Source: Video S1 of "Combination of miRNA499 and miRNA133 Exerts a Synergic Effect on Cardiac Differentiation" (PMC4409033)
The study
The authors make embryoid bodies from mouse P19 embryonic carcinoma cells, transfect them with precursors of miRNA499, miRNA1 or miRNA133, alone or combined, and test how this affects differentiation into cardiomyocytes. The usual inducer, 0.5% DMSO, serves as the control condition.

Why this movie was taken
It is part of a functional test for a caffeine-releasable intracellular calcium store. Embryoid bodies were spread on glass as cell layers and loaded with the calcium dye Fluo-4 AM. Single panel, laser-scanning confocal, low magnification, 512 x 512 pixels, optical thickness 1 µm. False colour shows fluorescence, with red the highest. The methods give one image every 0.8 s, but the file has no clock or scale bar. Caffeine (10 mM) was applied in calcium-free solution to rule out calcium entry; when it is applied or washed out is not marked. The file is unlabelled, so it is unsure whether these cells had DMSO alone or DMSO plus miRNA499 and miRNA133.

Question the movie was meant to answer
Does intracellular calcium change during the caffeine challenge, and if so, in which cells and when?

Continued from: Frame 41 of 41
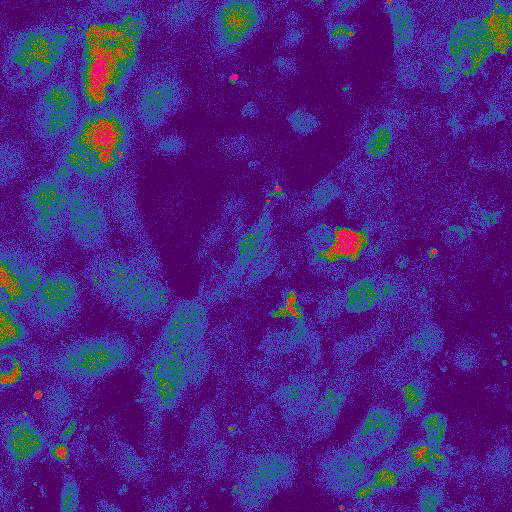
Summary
P19-derived cells keep cytosolic calcium low by pumping it into the endoplasmic or sarcoplasmic reticulum and out of the cell. Caffeine can empty that store by opening ryanodine receptors. At 0.8 s per frame, the layer rests until frame 7 (about 5 s), when cells across the large gap shift together; Fluo-4 then saturates in cells near the gap's tip at frame 8 (5.6 s). The dense sheet joins one frame later. Some cells partly clear calcium and release again at frames 12–14 (about 10 s). Recruitment widens through the outer cluster by frames 17–22 (13–17 s) and continues among cells across the gap to about frame 28 (22 s), when the same cells shift again, about twice as far. From frame 30 (23 s), stationary responders in separate groups dim together, more than twice as fast as before, although one chain cell releases a third time by frame 36 (28 s). By frame 41 (32 s), the gap-tip cell is close to its frame 1 level, while the star-shaped cell and some across the gap remain high. The two shifts probably mark solution changes, caffeine on and then off, with extrusion and SERCA uptake driving recovery.

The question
The movie answers the question partly. Intracellular calcium clearly changes: frames 7–8 show the onset, frames 8–28 the staggered recruitment, and frames 30–41 the layer-wide decline. Responders include the chain, dense sheet, star-shaped cell, outer cluster and many cells across the gap; others rise weakly or stay quiet. Their asynchronous, often prolonged rises argue against a coordinated beat, and calcium-free solution makes entry unlikely, so a caffeine-releasable store is the best explanation. Application and washout are unmarked; the shifts at frames 7 and 28 only suggest when they occurred. Without cell-type markers, a vehicle control or a treatment label, the movie cannot identify cardiomyocytes or test the miRNAs.

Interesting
1. Some cells release two or three times (frames 11–14 and 32–36). SERCA may refill stores between partial releases; in carp retinal neurons, 3–20 mM caffeine causes oscillations, and 10 mM gave two transients even without external calcium (PMC4053414). The repeat is fairly certain; the mechanism is not. Caffeine at 10–70 mM inhibits type 1 IP₃ receptors only modestly and spares types 2 and 3 (PMC4080982), so IP₃-driven release stays open. Imaging store calcium while blocking SERCA, ryanodine or IP₃ receptors would test this.

2. Recruitment lasts over 15 s, and several late cells rise stepwise. Slow caffeine delivery with differing thresholds seems likely; ATP or gap-junction relay is possible. Adding a tracer to the perfusion, with apyrase or a gap-junction blocker, would separate these, and would test whether the two shifts mark solution changes.

3. Recovery differs greatly between cells: the star-shaped cell stays saturated from frame 14 to 41, losing only its edges, while nearby dense-sheet cells clear. It may have weaker extrusion, a larger store or damage. The difference is clear, its cause uncertain. A lower-affinity dye, Na⁺/Ca²⁺ exchanger inhibition, and troponin and viability staining of the same cells would help.

